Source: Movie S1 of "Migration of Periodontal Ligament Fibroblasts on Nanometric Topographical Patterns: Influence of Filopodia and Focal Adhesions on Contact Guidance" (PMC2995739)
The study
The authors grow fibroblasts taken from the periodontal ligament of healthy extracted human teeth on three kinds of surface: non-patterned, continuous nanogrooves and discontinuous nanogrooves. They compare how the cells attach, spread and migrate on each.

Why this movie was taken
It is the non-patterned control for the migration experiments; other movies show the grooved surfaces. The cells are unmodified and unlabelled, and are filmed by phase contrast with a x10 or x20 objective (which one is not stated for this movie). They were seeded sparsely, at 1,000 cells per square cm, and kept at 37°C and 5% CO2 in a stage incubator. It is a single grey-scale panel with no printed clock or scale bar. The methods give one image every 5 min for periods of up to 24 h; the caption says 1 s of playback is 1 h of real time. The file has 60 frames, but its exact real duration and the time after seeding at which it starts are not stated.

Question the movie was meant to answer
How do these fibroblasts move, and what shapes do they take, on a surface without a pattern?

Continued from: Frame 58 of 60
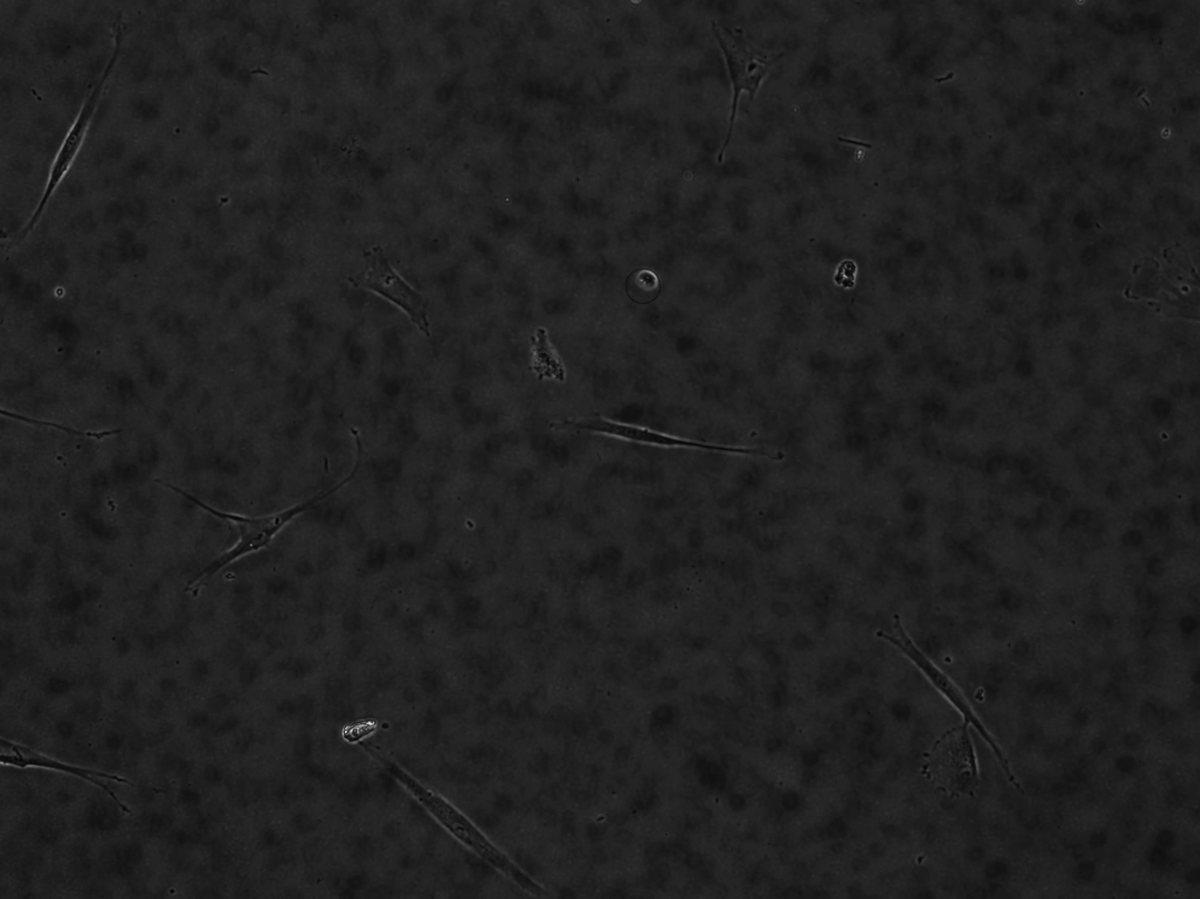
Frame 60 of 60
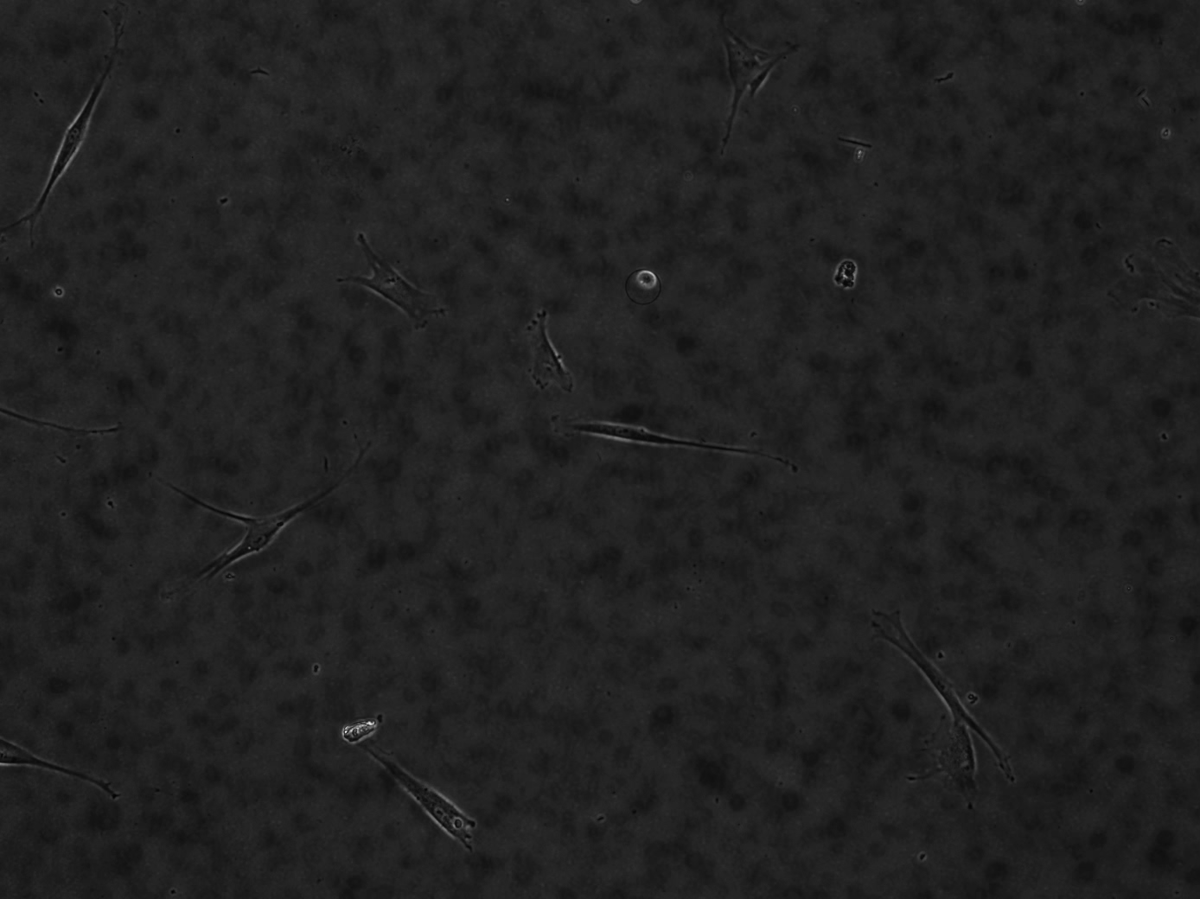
The fibroblasts end the movie still trading extension for recoil, and here it is an advancing end that fails. The lower cell stays stretched for one frame step, then its far end snaps back within the next, leaving a blunt, knobbly tip while its upper tip holds beside the granular body. Adhesions under that front probably gave way to actomyosin tension, so much of this cell's advance had been stretch rather than travel.

The cell just left of centre recovers again, flattening while its upper tip lengthens. The upper-left-of-centre cell turns a ragged margin into several arms with concave edges, and the re-spread cell at lower right draws its disc into points. The three-armed cell straightens its hooked arm as its lower arm re-extends faintly. The broad fan at the right edge advances again, the steadiest front in view. The vesicle-filled cell is unchanged: its small bright body sits inside the same thin ring, so nothing suggests spreading.

Without grooves, most of these cells make axes readily but rarely keep them, and share no heading; whether grooves stabilise them needs the other movies.

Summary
Each fibroblast crawls by a contest between protrusion, adhesion and actomyosin contraction (known mechanism; only shape is visible here). At 5 min per frame the movie would last about 5 h, but its real duration is not stated.

Already spread cells start as spindles, fans and a half-moon (frame 1). By frame 10 two of them had contracted and spread again in new shapes. Two round cells then spread: one became a spindle by frame 18, the other a disc at frame 27 and a spindle by frame 34. Reversals, side arms and sudden tail recoils continued throughout. The cell near the top travelled far, shedding a tail remnant by frame 41 and turning almost at right angles. The long-stalled lower-left spindle released its tail by frame 41, moved down and left the view. Collapses left of centre (frames 44 and 58) and at lower right (frame 54) were followed by re-spreading. Several cells mainly stretched. A vesicle-filled round cell fused its vacuoles and probably died.

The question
Partly answered. The cells take many shapes: slender spindles, fans, half-moons, discs and three- or many-armed forms (frames 1, 10, 27, 44, 60). They share no lasting long axis or heading: the average axis of the elongated cells wanders through the movie, whereas in the companion movie on nanogrooves most cells keep nearly one axis. Movement is intermittent: an end extends, another often releases suddenly, and the front frequently changes or fails. The cell near the top shows clear net travel (frames 1, 27, 44, 60), while the late-spreading cell, left of centre in the upper half, stays almost in place after polarising (frames 27–60). One exception is a broad fan entering at the right edge, which advances at every step over frames 53–60. The sample is small, cells leave view, and without a scale or firm duration I cannot give speeds.

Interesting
Both newly spreading cells rounded back before becoming spindles (frames 14–18 and 27–34). Contraction may break the disc's symmetry. I am confident of the sequence but not the cause, with only two cells. Mild myosin or ROCK inhibition, with labelled actin and paxillin, should show whether polarisation is delayed or fails.

The cell near the top left a straight remnant that stayed put from frame 44 to 60. It may be torn membrane on strong rear adhesions; in other cells, retraction fibres break and leave integrin-rich structures stuck where they formed (PMC5674152). I am fairly sure of its origin, but any function is a guess. Label membrane, integrin and tetraspanin, and see whether later cells follow it.

The vesicle-filled round cell above centre went from many small vesicles (frame 1) to about four (frame 27) and one or two (frame 44). Between frames 55 and 56 these vanished, leaving a small body in a thin ring that stayed the same size. This resembles vacuolar death, as in methuosis (PMC3118192), more than spreading, but phase contrast cannot prove it. A viability dye, annexin V, and macropinosome and lysosome markers would decide.

